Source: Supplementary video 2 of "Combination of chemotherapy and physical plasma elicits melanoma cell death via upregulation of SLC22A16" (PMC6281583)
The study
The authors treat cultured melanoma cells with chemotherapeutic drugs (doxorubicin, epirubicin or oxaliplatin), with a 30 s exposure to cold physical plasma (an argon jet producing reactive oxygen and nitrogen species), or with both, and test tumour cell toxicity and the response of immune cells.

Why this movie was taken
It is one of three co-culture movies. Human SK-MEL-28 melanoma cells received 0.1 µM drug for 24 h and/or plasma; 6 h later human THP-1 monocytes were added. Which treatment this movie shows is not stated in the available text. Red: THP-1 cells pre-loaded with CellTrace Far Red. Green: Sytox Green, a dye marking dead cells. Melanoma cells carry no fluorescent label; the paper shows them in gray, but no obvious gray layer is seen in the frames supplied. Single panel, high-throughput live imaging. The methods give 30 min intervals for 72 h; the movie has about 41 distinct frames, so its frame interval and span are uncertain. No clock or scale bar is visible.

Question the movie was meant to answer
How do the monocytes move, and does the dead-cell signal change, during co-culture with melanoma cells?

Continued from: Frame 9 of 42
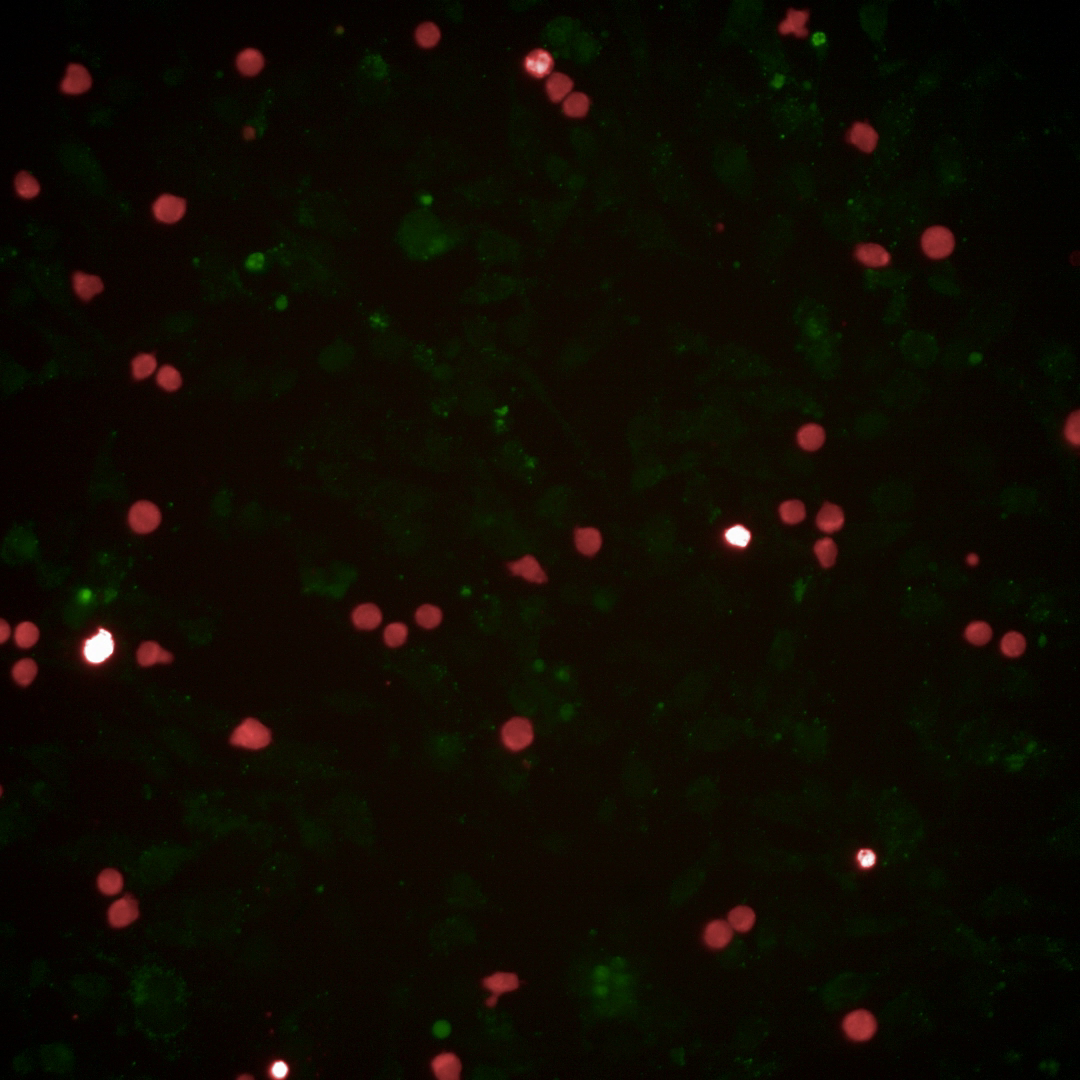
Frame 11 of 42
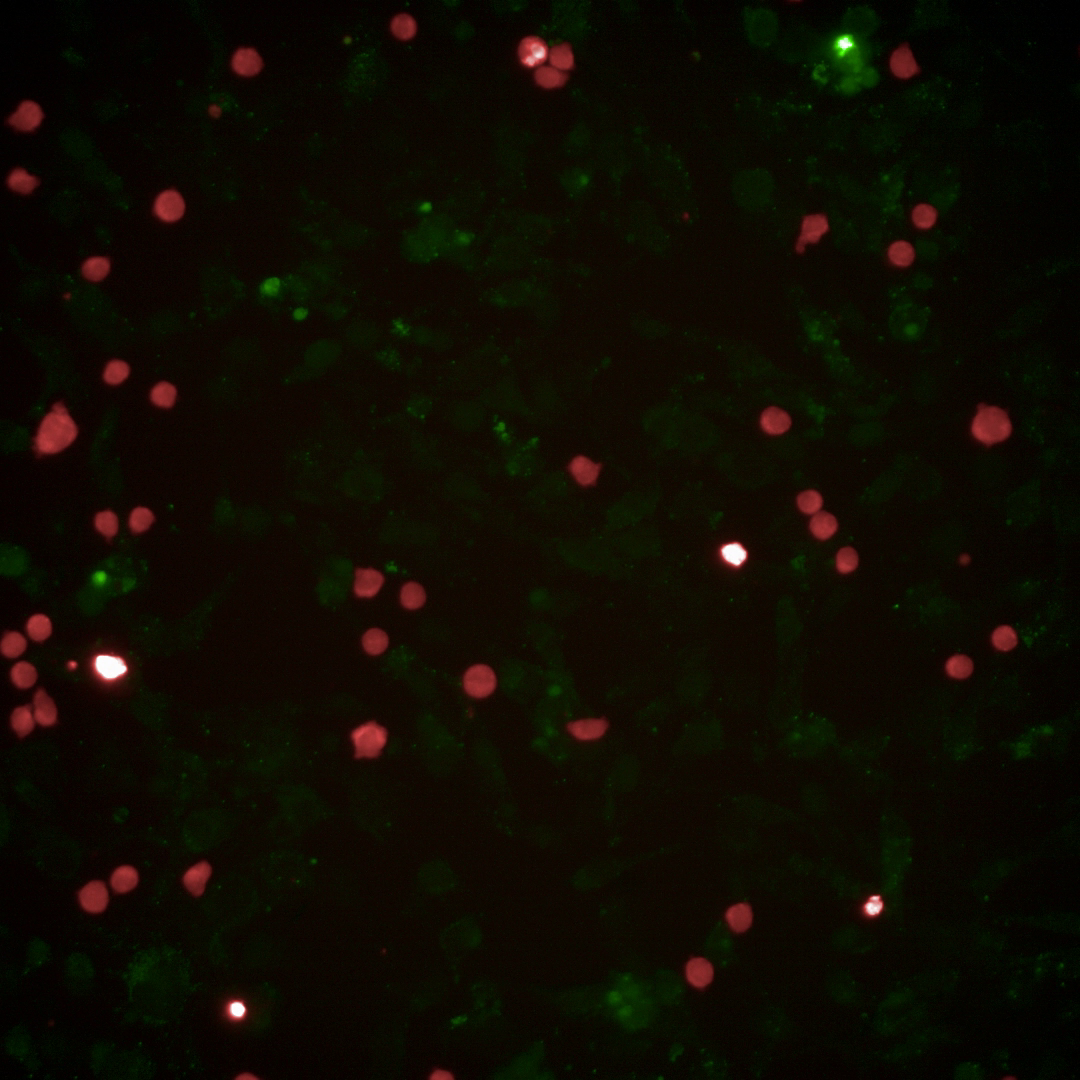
THP-1 monocytes are still cycling: two more large, smooth spheres have each given way to two clearly smaller cells. One of them, above the notched corpse, is probably one of the cells I suspected of mitotic rounding, which strengthens that idea. Both new pairs first lay close together and then moved apart, so sisters here do not stay attached for long. Another large sphere near the centre remains undivided.

Melanoma damage has intensified at one site. Two compact Sytox spots near a spiky monocyte have been followed by an intense spot within a lobed, diffuse body, probably a melanoma cell breaking up. That monocyte lay close by before apparently leaving the field, and another moved up alongside; neither visibly engulfs the material, and whether contact contributed is unclear. The isolated round Sytox body has disappeared from its place, suggesting detachment or loss of signal.

The small pair now both touch the speckled corpse, one flattened, favouring adhesion over shared drift.

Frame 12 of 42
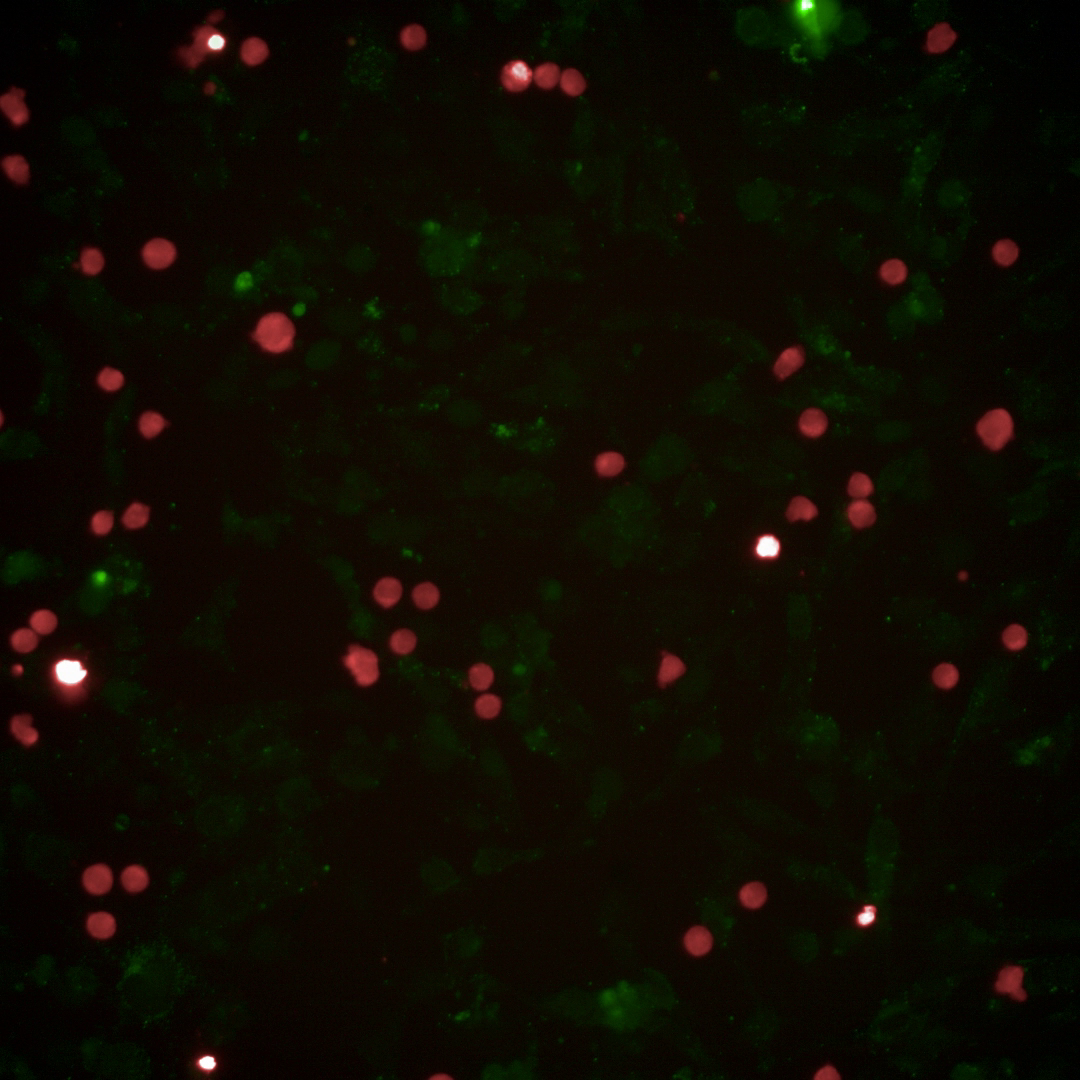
The THP-1 monocytes keep cycling: the large sphere near the centre, undivided last time, has given way to two smaller cells at the same place. This again supports reading large, smooth spheres as mitotic rounding, although an equally large, lobed monocyte close by has not divided.

Contacts stay brief. The speckled corpse and its two companions have opened into a chain, with only the nearer companion still beside the corpse and the flattened one round again, so the adhesion I favoured is at best weak. The notched corpse has shifted toward its neighbours and now has a dim labelled body beneath it; overlap is likelier than uptake. Another intensely bright spot, within a lobed monocyte, has appeared at an edge, either a dying cell carried in or one holding dead material.

The breaking-up melanoma remnant moved while its faint round neighbours barely shifted, so it has probably detached. The monocyte alongside moved away, again without engulfing it, and Sytox signal elsewhere is little changed.

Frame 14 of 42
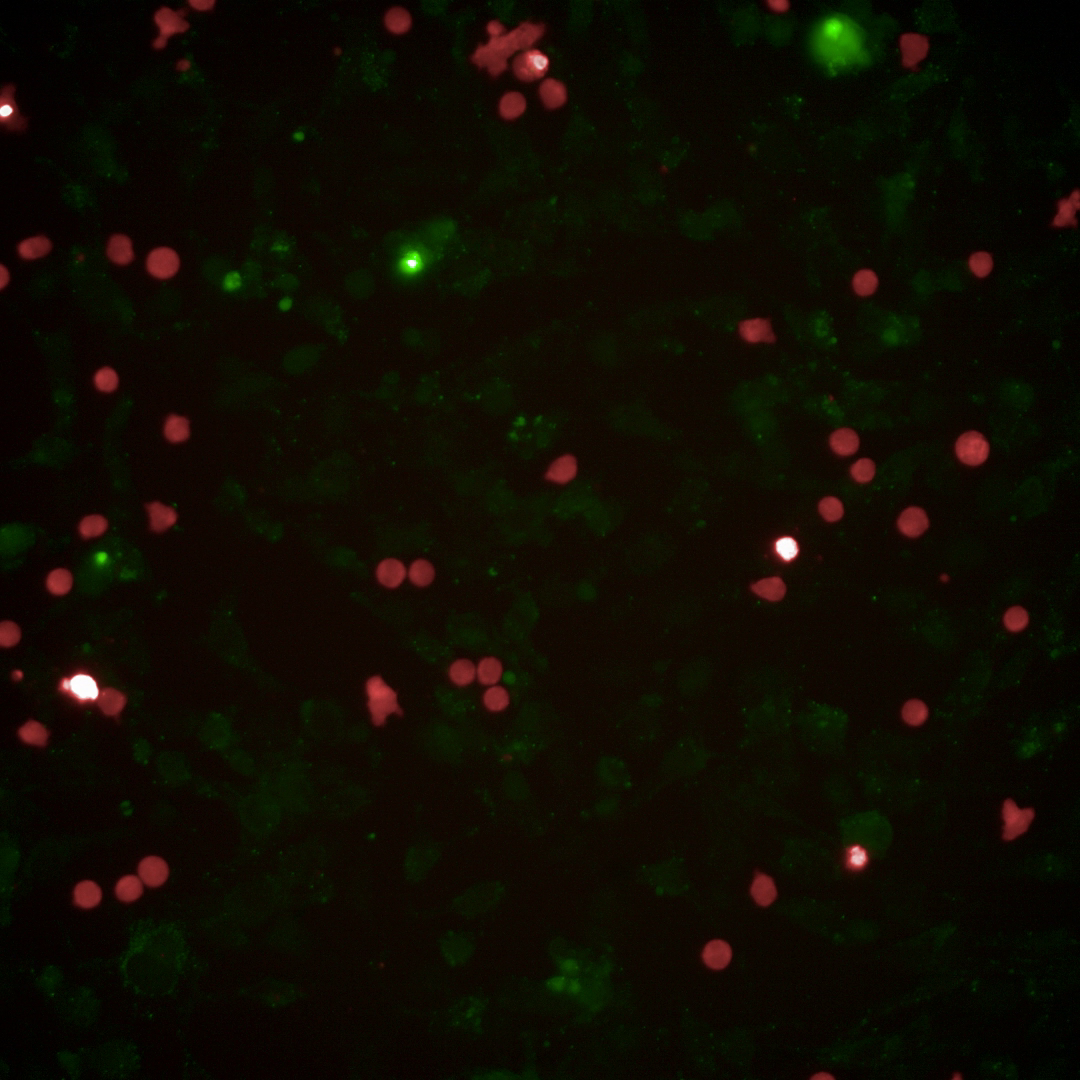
Another melanoma cell is probably dying, without a monocyte at its side. A lobed, diffusely Sytox-bright body changes little at first, then acquires one intense compact spot, which fits condensed DNA becoming accessible as the membrane fails; a bright remnant drifting in is also possible. The nearest labelled cells stay well clear, so earlier drug or plasma injury explains this better than contact killing. The older detached remnant has moved again and become rounder and more diffuse, either from further breakdown or from leaving focus.

A different melanoma cell, faintly visible beneath the bright THP-1 body at lower right, retracts from a long spindle and rounds up. It takes up no strong Sytox, so mitotic rounding is as plausible as early injury. The labelled body above it blurs as though lifted out of focus.

THP-1 motility looks more convincing: a tapered monocyte apparently travels several diameters to the central corpse, which barely moves. The dim body under the notched corpse now emerges beside it, supporting overlap over uptake. An irregular, branched labelled mass has arrived by the speckled corpse. The lobed monocyte near another intense spot stays apart while a separate labelled body carries the spot to the field edge, so they were probably separate cells. No new monocyte division is clear, though one large lobed cell has rounded.

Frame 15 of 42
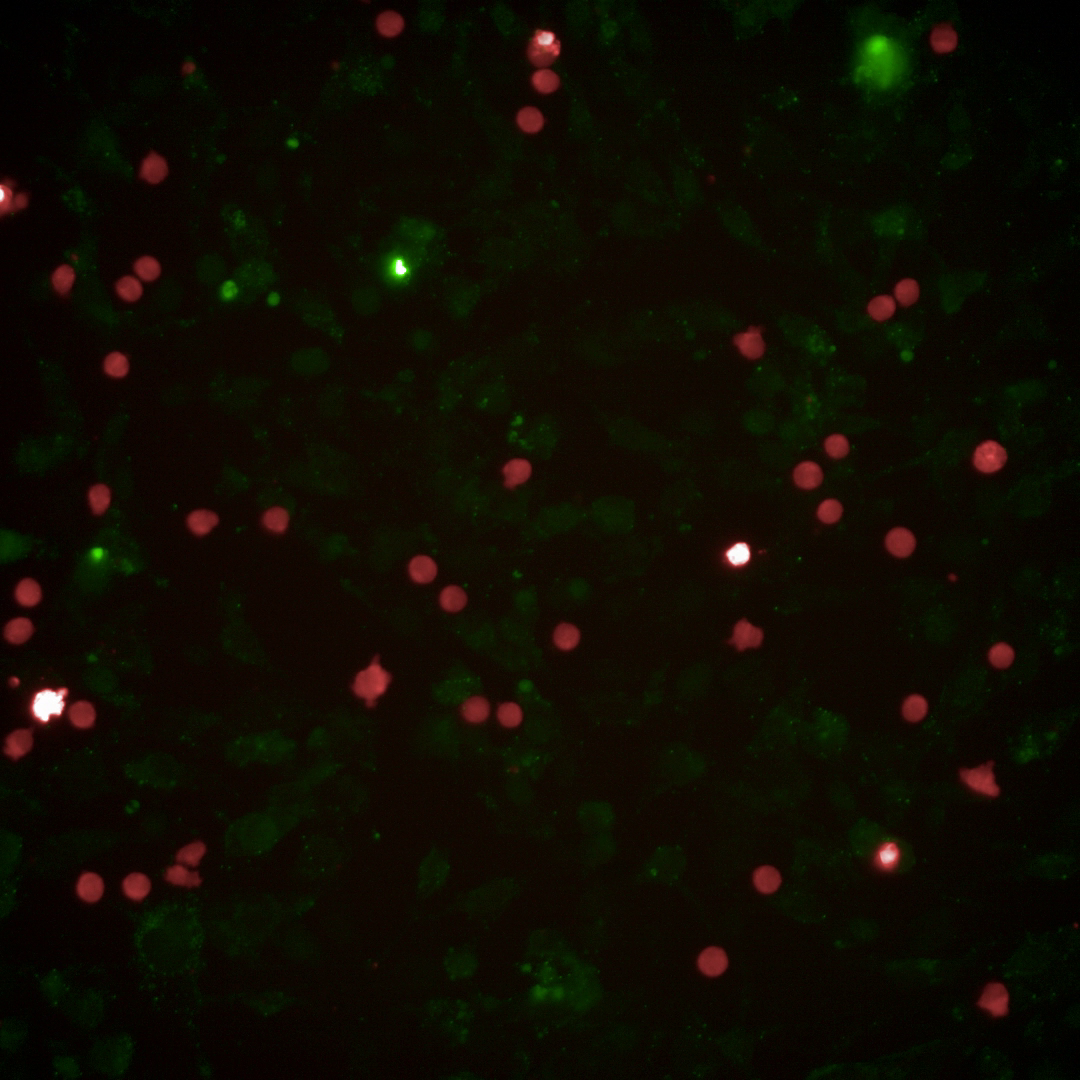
THP-1 monocytes continue to remodel their surfaces and probably to divide. Next to the two round cells below the notched corpse, a large round monocyte has been replaced by two smaller, uneven bodies lying close together. This fits very recent cytokinesis, with the daughters not yet rounded, although fragmentation or an incoming cell is possible. The large irregular monocyte near the centre has become a spiky star, whereas several pronged cells are now pear-shaped, so protrusions probably form and retract between frames. The rounded melanoma cell under the bright lower-right body has become two-lobed without strong Sytox uptake, which fits a melanoma division, though blebbing could look alike.

Contacts still do not last. The central trio has split, the branched mass beside the speckled corpse has gone from view, and the central corpse has moved well over a diameter away from its tapered companion. That corpse's displacement again shows how much passive transport contributes. The notched corpse is now ragged, suggesting further breakdown, though a monocyte overlying it could look similar.

The intense Sytox spot persists near its original place within the lobed melanoma body, supporting local death over a drifting remnant. No monocyte touches it, and no wider wave of death follows.

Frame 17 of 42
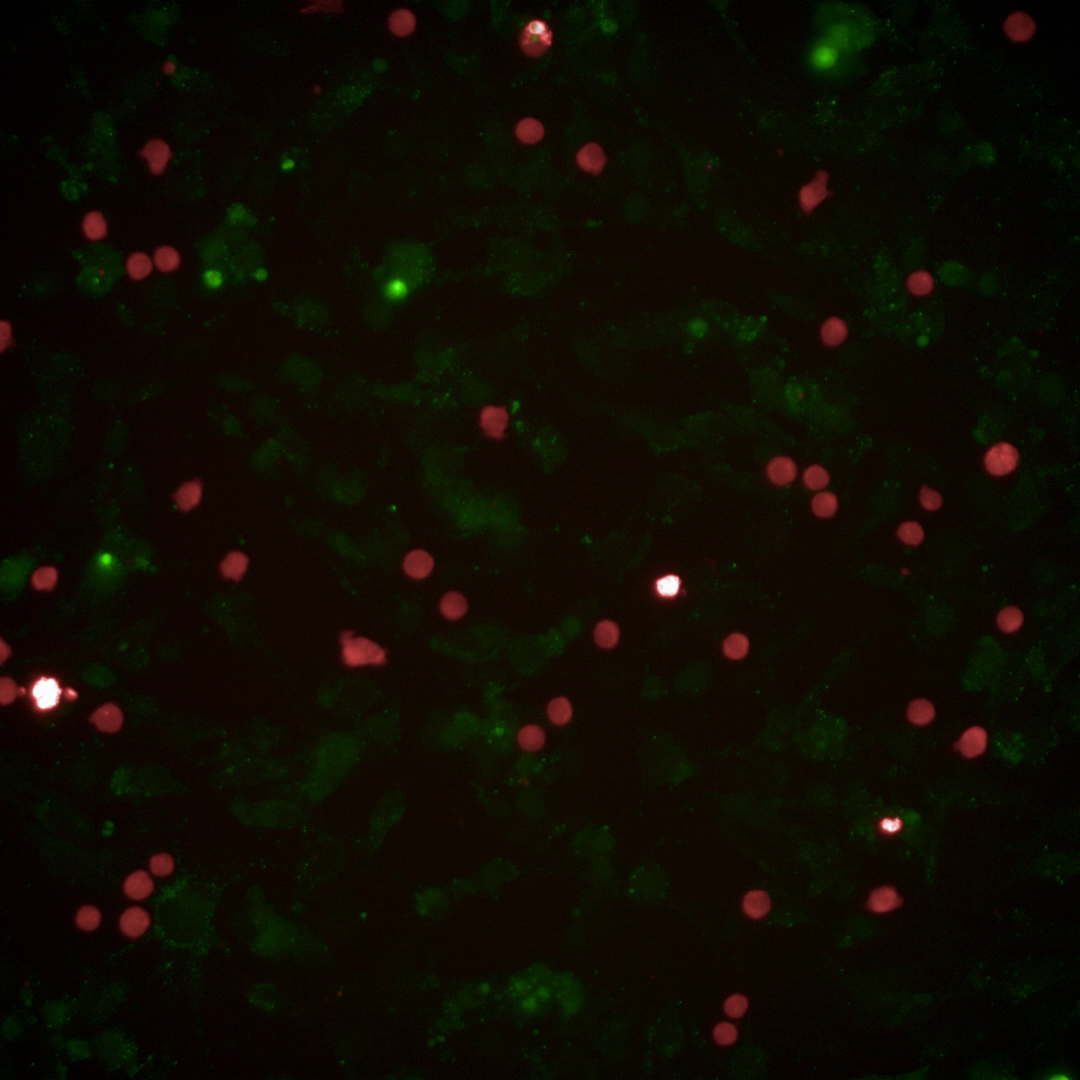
THP-1 monocytes keep dividing: two more large, smooth spheres each become a tight pair of smaller cells and then separate, and one daughter turns pointed soon after. Below the notched corpse, the two uneven bodies appear to have become smooth, round cells, supporting daughters over fragments. The large spiky monocyte is now a blunt wedge, fitting shape remodelling without much travel.

The notched corpse has small labelled pieces beside it, so it is probably fragmenting, and no monocyte visibly takes the pieces up. The bright body at lower right is sharp again, with the compact, two-lobed core it had before; the melanoma cell beneath it has lost its rounded shape and turned irregular and granular, so the body's broad blurred rim was probably an effect of being lifted rather than a sign of its decay. The central corpse again outpaces its neighbour, so passive transport persists.

At the opposite edge, a labelled body moves inward carrying an intense spot, then neither can be found. The spot carries CellTrace without detectable Sytox at its rim, so a monocyte holding dye-rich debris, or a shrinking monocyte with an intact membrane, fits better than one whose membrane has failed. The lobed melanoma body keeps its spot, now less intense, with no monocyte touching it and no spreading death.

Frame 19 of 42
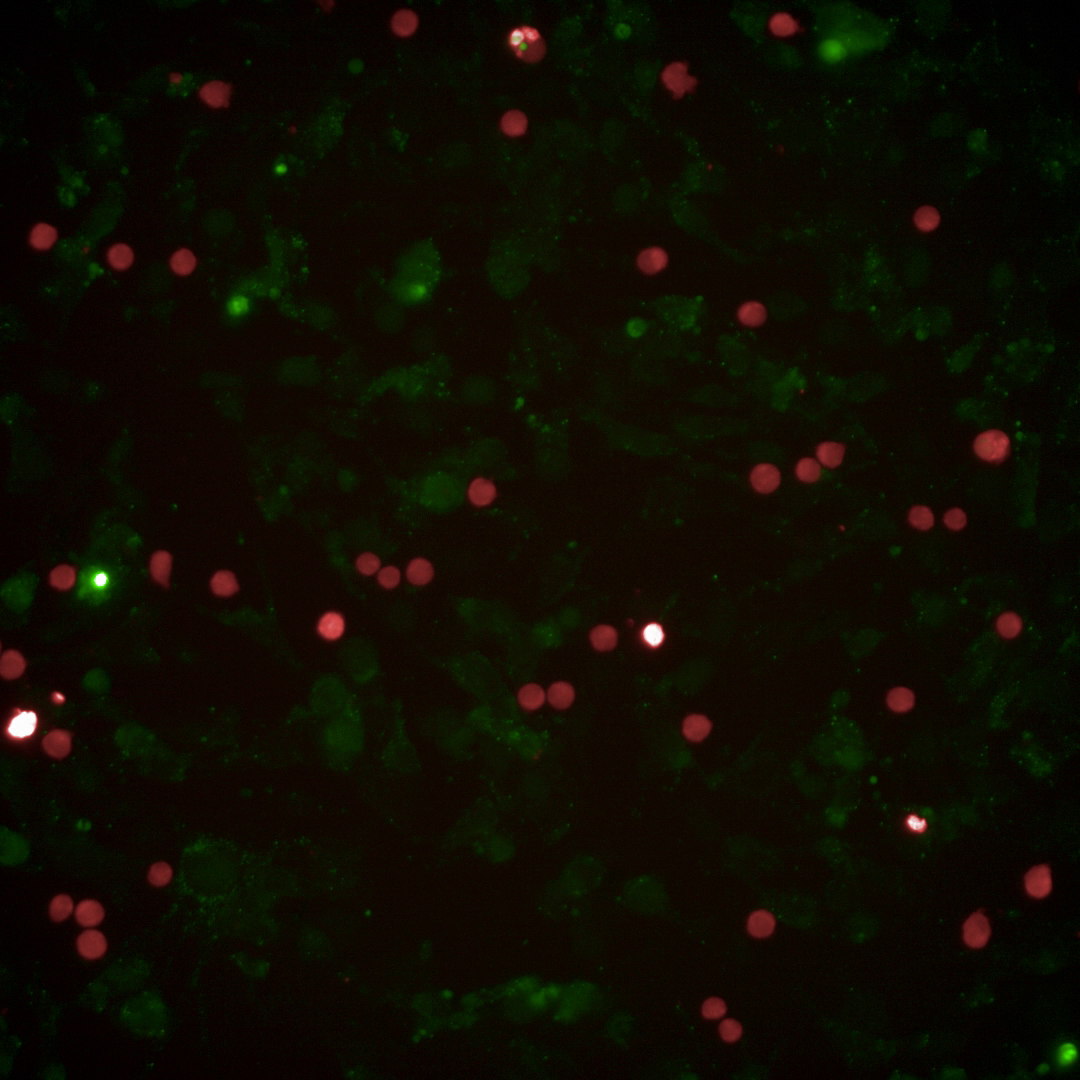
THP-1 monocytes keep dividing and reshaping. Near the centre-left, a large round cell and its neighbour stay as two at first, then give way to three: two touching small cells beside one larger one. This fits cytokinesis, though an arriving cell is possible. The blunt wedge-shaped monocyte nearby quickly rounds into a smooth, brighter sphere and stays that way, probably entering mitosis; thickening on rounding would also raise its CellTrace signal. Two monocytes near the leftmost melanoma remnant meet and part, so contact is again brief.

Sytox changes are local and opposite. In the lobed melanoma body the spot fades, suggesting DNA breakdown or focus loss, whereas the leftmost remnant changes little and then brightens abruptly, consistent with membrane failure or chromatin condensation. A monocyte now lies close to it, but it was nearby beforehand and engulfs nothing visible, so a role in killing remains unproven.

The speckled corpse now holds several bright fragments, one Sytox-positive, fitting nuclear fragmentation, although ingested debris could look alike.

